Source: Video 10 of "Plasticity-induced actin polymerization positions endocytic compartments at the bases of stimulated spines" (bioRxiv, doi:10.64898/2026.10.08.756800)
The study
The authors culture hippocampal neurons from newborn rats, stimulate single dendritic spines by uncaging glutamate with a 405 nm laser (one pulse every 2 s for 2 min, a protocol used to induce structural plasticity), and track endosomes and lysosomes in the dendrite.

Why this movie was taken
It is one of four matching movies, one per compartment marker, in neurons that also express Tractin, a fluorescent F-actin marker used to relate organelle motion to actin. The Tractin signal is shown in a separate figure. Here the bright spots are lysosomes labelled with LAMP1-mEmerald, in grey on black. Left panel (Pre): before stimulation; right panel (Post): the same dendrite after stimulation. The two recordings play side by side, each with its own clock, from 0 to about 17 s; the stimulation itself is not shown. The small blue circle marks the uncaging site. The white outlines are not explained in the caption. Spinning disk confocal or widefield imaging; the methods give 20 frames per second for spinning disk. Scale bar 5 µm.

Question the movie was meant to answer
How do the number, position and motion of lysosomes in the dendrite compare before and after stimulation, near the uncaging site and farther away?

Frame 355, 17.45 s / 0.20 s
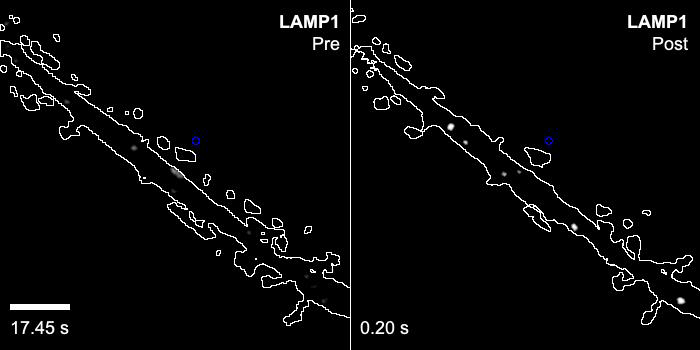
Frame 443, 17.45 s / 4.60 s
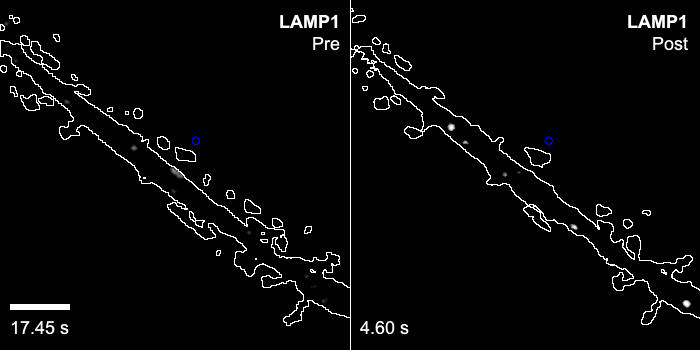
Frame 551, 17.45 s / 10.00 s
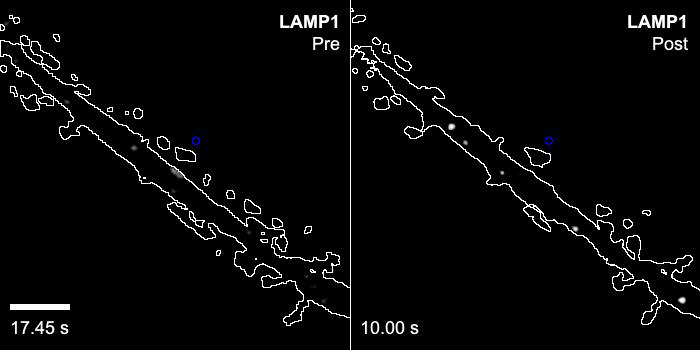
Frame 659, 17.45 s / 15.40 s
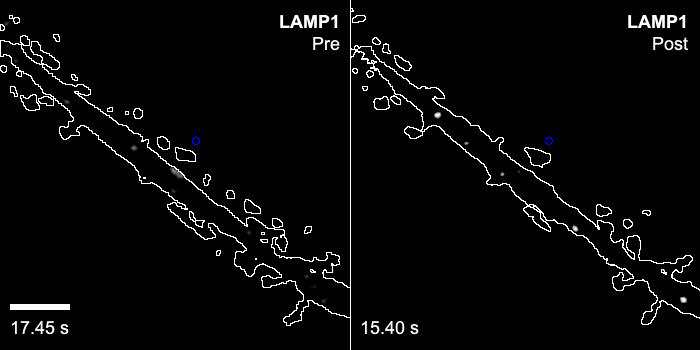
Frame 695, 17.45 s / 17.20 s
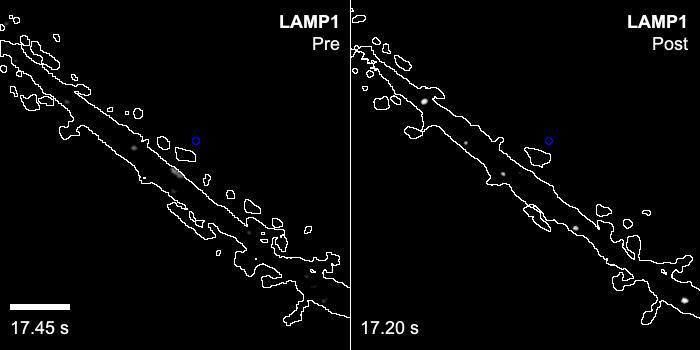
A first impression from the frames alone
Single-spine stimulation is followed by near-arrest of lysosomes along the whole visible shaft, not only beside the spine. Frames: for the first 12 s of Post, every visible lysosome stays within a few tenths of a micron and no lysosome is seen running through the shaft. Over a similar time in Pre, many lysosomes ran several microns in both directions. Lysosomes 7-17 µm away are as confined as those at 3.6-5 µm. Known: a stimulated spine's calcium and actin signal is usually thought to be local, so a trap at one spine base would not hold organelles this far away. Inference: possible causes are a spreading signal (shaft calcium, a diffusing kinase or GTPase), a motor-adaptor switch on the lysosomes, shaft-wide actin, several spines sensing glutamate, or light stress. A quiet period by chance remains possible in one dendrite.

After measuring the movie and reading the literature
Lysosome standstill spans microns but stays local
In one dendrite, lysosomes within about 7 µm of a stimulated spine mostly stop travelling for 12 s, as the paper already plots, while the idea that the whole shaft stops rests on one of six lysosomes and fails in four of four other stimulated movies.

The test that would decide this, a repeat of the same dendrite without stimulation, does not exist in the material, and the movies that can test 'the whole shaft' speak against it.

What is seen: after stimulation, 6 of 6 visible lysosomes stay within 0.12-0.84 µm along the shaft for 12 s. Before it, 13 of 24 tracks covered at least 2 µm, with crossings in both directions. The spots do not move together, so drift or frozen frames do not explain the stillness. It then ends for 1 of 6: the lysosome 7.2 µm to the left runs 3.3 µm outward.

Five of the six lie within 7.2 µm of the site along the shaft. One, at 16.8 µm, carries the distance claim. Even before stimulation, 9 of 12 tracks at least 10 µm away covered under 2 µm, so its stillness says little. Dim spots also fall from about 4.3 to 0.5 per frame, and the authors threshold their movies automatically, so faint movers may be hidden.

In 4 of 4 other stimulated movies, organelles around the site are still, but each has at least one run farther out by kymograph. My automatic tracker caught such runs in only 2 of the 4, missing the others. In the one mock movie, runs persist. These are one LAMP1 and three Rab movies, plus a Rab4 mock.

The paper plots the same pattern. In Fig S2D the LAMP1 transport fraction is about 0.1 at the site and recovers to about 0.8-1.0 at 10-18 µm. Raised F-actin averages about 20 µm. Fig S8 shows this dendrite: the outline reaches roughly -10 to +12 µm and holds four confined lysosomes; the runner reaches its left edge. So stillness at 6-8 µm is expected without a spreading kinase or motor switch.

Two facts sit badly with actin as a strict stop: the far lysosome is still outside the outline, and in 3 of 4 Fig S8 panels a run lies wholly or partly inside it. The cause is untested in this dendrite; the paper supports actin in others through latrunculin A, and excludes laser alone by the mock.

The nearest paper opened reported proximal but not distal confinement of GluA1 vesicles after the same stimulation; lysosome stalling at dendritic actin was also known. What remains new is one paused lysosome, for which chance is the simplest reading. Transport fraction against distance from each dendrite's own actin edge, over minutes, would settle it.

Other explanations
(a) Shaft-wide signal or motor switch: predicts no runs at 10-16 µm. Against: distant Post runs in 4 of 4 movies by kymograph and recovery in Fig S2D. For: 1 far lysosome here, and whole-dendrite LAMP1 transport falls from about 0.77 to 0.32 in Fig 1D, which fits either reading. About 5%. 
(b) Chance pause of the far lysosome: 9 of 12 far Pre tracks also covered under 2 µm, though 3 of 12 covered more. About 60% for that lysosome; unlikely for the whole set, but no unstimulated repeat of this dendrite exists. 
(c) Processing: histogram matching and an automatic Shanbhag threshold, with equal display ranges Pre and Post. The loss of dim spots here and in Video 5, but little in the mock, could be hidden movers or real disappearance; it cannot stop visible spots. About 15% that it exaggerates the quiet; needs raw data. 
(d) Laser or light stress: mock LAMP1 fractions unchanged, Fig S3C; under 5%. The mock movie itself is Rab4, not LAMP1. 
(e) Several spines stimulated: targets chosen >2 µm from neighbours, laser power calibrated in the earlier paper; untested in this dendrite, about 5%.

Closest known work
Nearest opened: PMC11326776 (passages), same first author: GluA1 vesicles lose active transport in the third of dendrite nearest a stimulated spine (Zone 1) but not in Zones 2 and 3; actin expands over about 30 µm on average. Same stimulation and mechanism, different cargo. PMC6669925 (opened, passages): dendritic lysosomes stall at F-actin patches; latrunculin A raises mobility; no single-spine uncaging in the passages read. It cites Goo et al. 2017 for lysosomes stalled at spine bases after local stimulation (Goo not found in search). PMC10914971 (abstract only): BDNF mRNA confined under spines after chemical LTP. What is left as new: only the single lysosome that stayed put outside the actin outline.

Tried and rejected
Shared drift or frozen frames: rejected, Post frames keep changing and spots move independently. Automatic tracks for the other movies: missed fast or short runs in Videos 5, 8, 9, gave only 3 Pre tracks each for Videos 7 and 8, and a wrong distance axis for Video 9, so kymographs were read by eye. Seeds on the blue ring in a check discarded. Search for shaft-wide organelle arrest after single-spine uncaging: nothing relevant. Tests that the claim needs and that could not be run: repeat recording of this dendrite without stimulation, longer recording, raw unthresholded data, transport fraction against distance from each dendrite's actin edge. Videos 1-4 not opened (limit of five); tracks for the Rab4, Rab7 and Rab11 RFP examples seen in Fig S3A.

